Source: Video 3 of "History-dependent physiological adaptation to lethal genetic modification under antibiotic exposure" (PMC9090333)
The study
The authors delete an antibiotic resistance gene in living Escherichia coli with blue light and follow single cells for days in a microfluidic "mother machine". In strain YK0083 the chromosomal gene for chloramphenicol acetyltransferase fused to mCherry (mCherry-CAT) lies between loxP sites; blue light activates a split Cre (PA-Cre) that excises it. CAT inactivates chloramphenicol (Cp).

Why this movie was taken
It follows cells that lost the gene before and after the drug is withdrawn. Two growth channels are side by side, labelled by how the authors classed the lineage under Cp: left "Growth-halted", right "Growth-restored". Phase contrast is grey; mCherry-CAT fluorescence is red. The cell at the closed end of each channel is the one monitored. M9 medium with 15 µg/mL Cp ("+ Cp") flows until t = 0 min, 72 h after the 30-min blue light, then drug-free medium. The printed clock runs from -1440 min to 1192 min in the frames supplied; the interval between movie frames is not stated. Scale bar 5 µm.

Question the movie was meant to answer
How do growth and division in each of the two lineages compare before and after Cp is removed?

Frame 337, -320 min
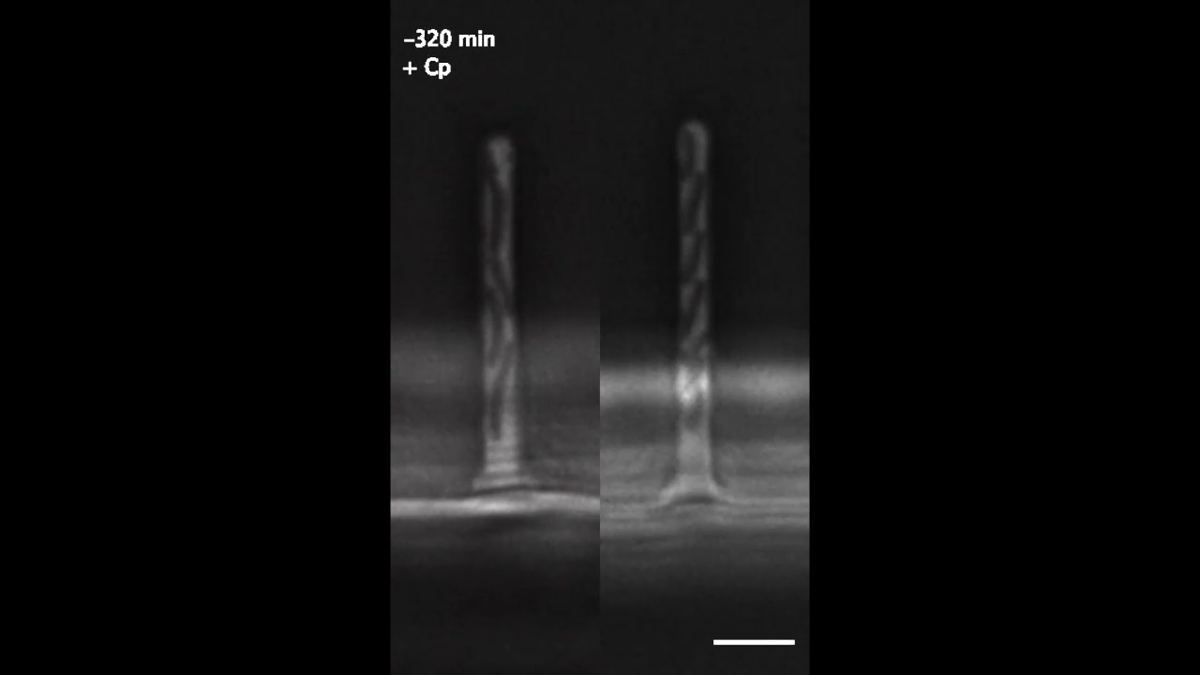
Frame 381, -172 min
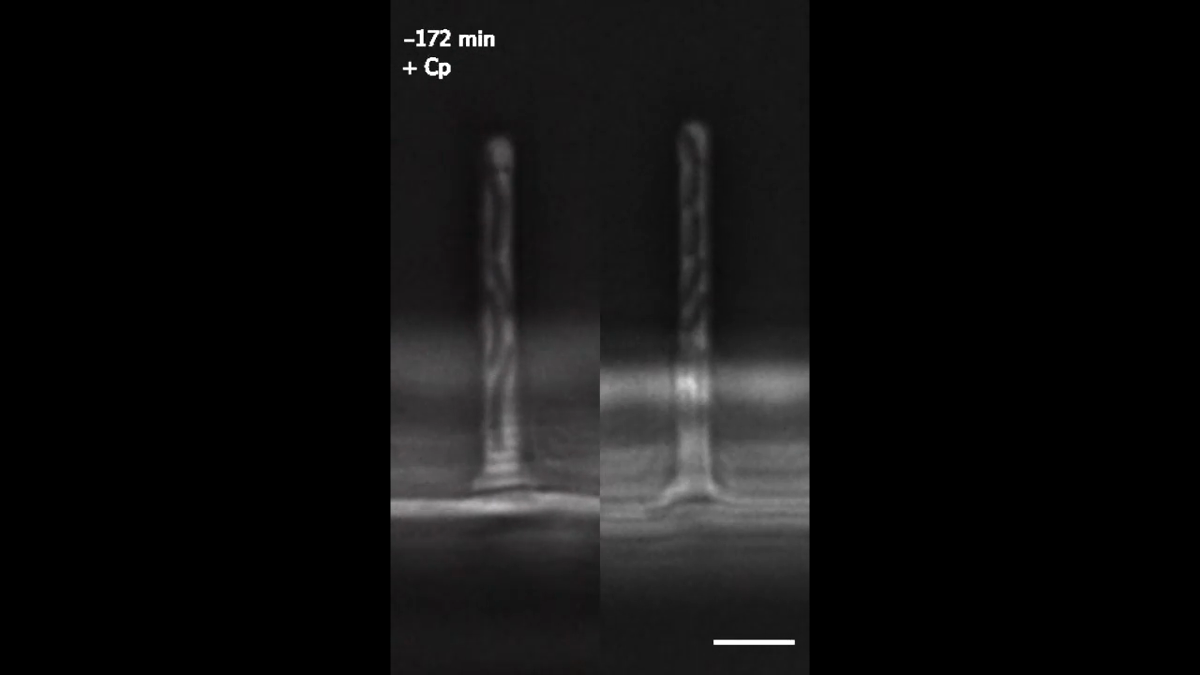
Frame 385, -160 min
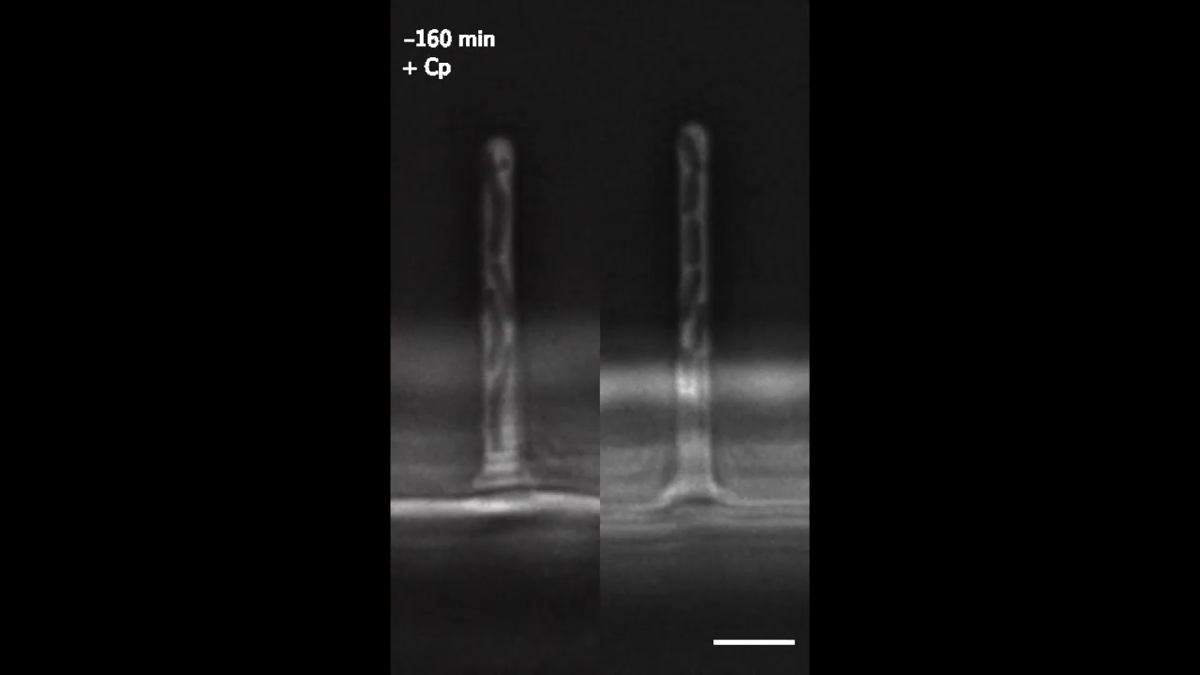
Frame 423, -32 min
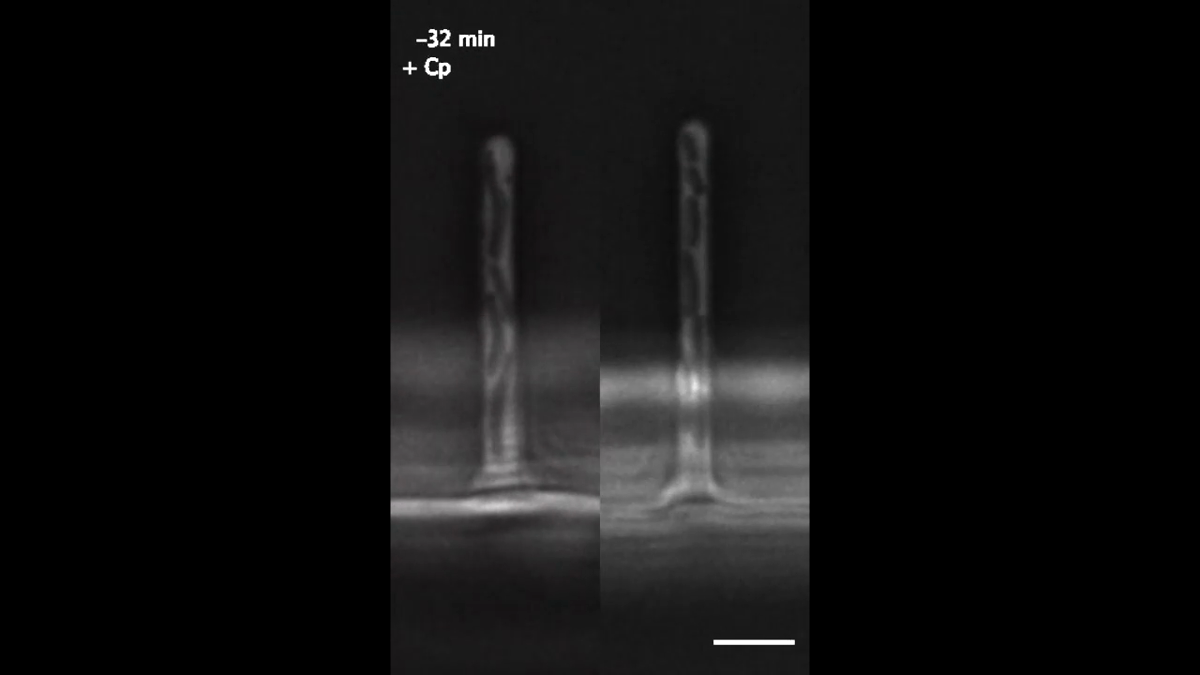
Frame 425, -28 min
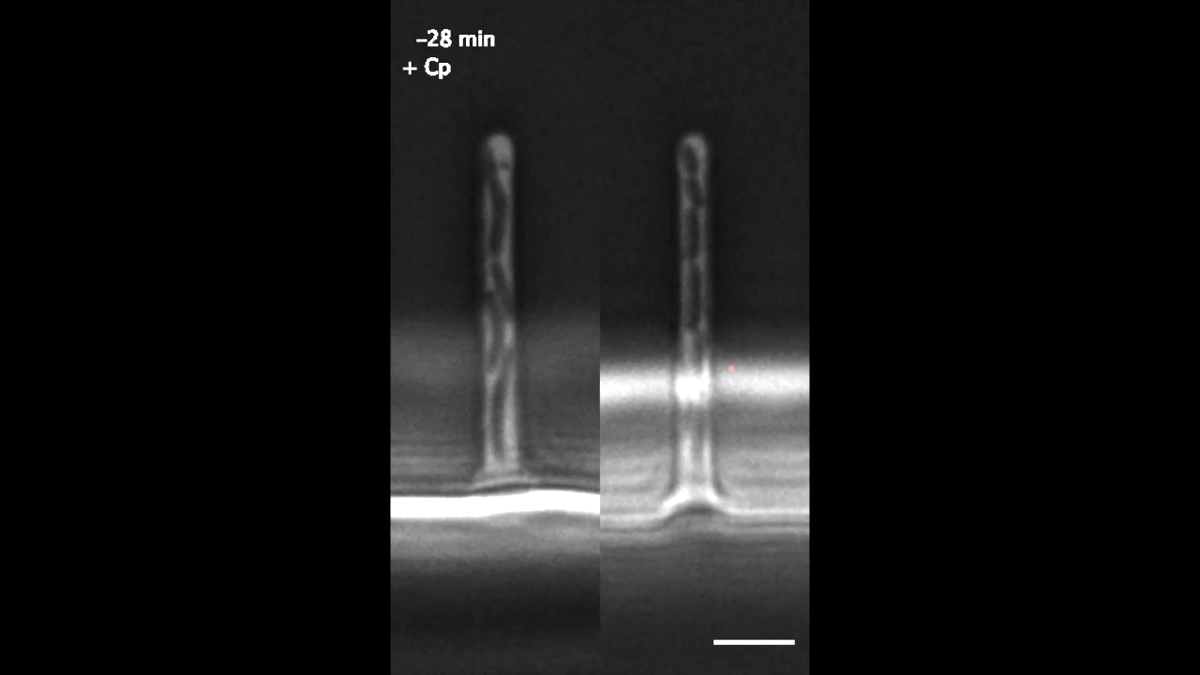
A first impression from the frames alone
The 'halted' lineage may have been starting to escape arrest before chloramphenicol was removed. Seen: the outermost halted pole creeps the same way throughout the drug period. It moves only about 0.3 µm in each of several multi-hour windows earlier on, about 0.6 µm between -320 and -172 min, and about 0.5 µm more by -32 min. Over that last interval the boundary below the innermost rod moves about as far as in the preceding 20 h. Inference: two markers at different depths speeding up together suggests very slow elongation that is accelerating, so 'halted' and 'restored' may be early and late stages of one adaptation rather than separate fates. Sliding toward the mouth remains possible. Drug removal cut the test short.

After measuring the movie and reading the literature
"Halted" cells lengthened faster before drug removal
In one channel of bacteria labelled growth-halted by an antibiotic, three of four cells were still lengthening very slowly and did so faster in the last five hours or so before the drug was removed, but whether they would have recovered in the drug was not tested.

The decisive test is missing: nobody can see from this movie whether these cells would have recovered in the drug, because the outer cells were flushed and the drug withdrawn. No cell of the four is seen to escape.

What is seen is in one channel. The cells called growth-halted are not quite still. In the last day under chloramphenicol three of four rods lengthened: the outermost from 5.2 to 7.2 µm, the innermost from 5.5 to 6.1 and a third from 4.7 to 5.1; the fourth did not. Channel walls moved by no more than about 0.05 px, and the innermost rod's inner pole did not move outward. This is elongation, not sliding; tilt could matter for the innermost rod but not the outermost.

The same three rods were fastest in the last five hours. Movement was clear at first, nearly stopped, then resumed; hinge fits that leave out the final jump find a strong bend in five of six markers, near -5 h for the two that the first reader named but spread from -8.6 to -3.3 h. Late rates are only about twice the earliest ones. The claim that the inner boundary moved as far as in the preceding 20 h fails: 0.25 against 0.51 µm, mostly in four frames.

One restored lineage, Video 2, shows a plateau and then a ramp to about 0.06/h, and the rates here, 0.008-0.032/h, resemble its start. Of two pre-deleted controls neither shows a reliable late rise, though one boundary in Video 4 was too erratic to use and Video 6 was not measured to its end. This fits an early exit from arrest without showing it.

The best rival is a shared change in the device: the paper's median rates rise near 67-68 h in non-deleted, restored and halted cells alike. The restored neighbour did not speed up (0.126 against 0.107/h, overlapping intervals), which weakens the rival without removing it. Another halted cell swelled and then shrank (Fig 3E).

The source paper already plots slow growth of a halted cell, seemingly this one, with a slight late rise; the passages read do not discuss it. Reversible arrest under chloramphenicol is known in CAT-bearing E. coli (PMC10953537). What remains is a modest new case: probable late acceleration in three of four cells of one halted channel. That halted and restored cells are stages of one process is untested. The deposited traces could test it by comparing late growth of halted lineages with non-deleted cells of the same run.

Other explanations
1. Sliding toward the mouth. Against: lengths rise, and the innermost rod's inner pole does not move outward. For: rod 2 shifts without lengthening. Sole cause 7%.

2. Tilt or bending. Untilting an 82 px rod gains about 2-3 px (inference); the outer rod gained about 32 px. It may explain much of the innermost rod's late 5 px gain; 15% for that rod.

3. Imaging change. Focus and illumination jump at frame 425, when a left wall region shifts -2.3 px; walls are still before it. The jump in frames 417-423 may be settling or focus and is not counted. 5% for the whole effect.

4. Shared change in the device at about 67-68 h after blue light. For: Fig 3-figure supplement 1B medians rise then in non-deleted, restored and halted lineages together, near the onset here (about 66.7 h). Against: the restored channel of this movie does not speed up, 0.126/h (5-95% 0.101-0.156) before and 0.107/h (0.087-0.139) after frame 337; the intervals overlap, so a modest rise is not excluded. 30%.

5. Transient swelling that would have reversed, as in Fig 3E. Not excluded; 22%.

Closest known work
Nearest: PMC9090333 (source, opened): same strain and drug; restoration after near-arrest under constant Cp, and slow size increase of a halted cell plotted. Left as new: a measured late acceleration in 3 of 4 cells of one channel classed as halted, not remarked on in the passages read.

PMC10953537 (passages opened): E. coli under chloramphenicol with CAT present; slow and fast states are interchangeable, cells are intact but non-growing for about 30 h, and a slow cell divides again after drug removal. Same: arrest is reversible. Differs: resistance gene kept, much higher drug, no gene deletion.

PMC12607569 (abstract only): arrest then resumed growth under constant acid stress. PMC5738893 (abstract only): cells that stay non-growing after drug removal.

Four searches returned no report of halted cat-deleted cells re-accelerating under drug; that is a limited search.

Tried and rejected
Rejected: 'innermost boundary moved as far as in the preceding 20 h' (half as far, mostly in the last four frames); 'steady creep then acceleration' (early movement, plateau, re-acceleration); 'all markers speed up together' (bends spread over about 5 h, rod 2 does not lengthen).

Methods: uniform-strain fit of the left channel too coarse below 0.01/h; the same method reads about 0.1/h in the visibly growing right channel. First Video 4 trackers jumped between ridges; repeated with a smaller window. The upper boundary then moved about 0.2 µm in 43 h without late acceleration; the lower one was erratic and gave +0.027 µm/h in the last 300 min after negative slopes, so it is not counted as clean control evidence. First Video 2 alignment failed and was redone on walls. In Video 2 the tracker may lag after about 2750 min, and one early slope (0.0147/h, 1769-2005 min) comes mainly from a step of about 6 px near 1950 min; only the order plateau then rise is used.

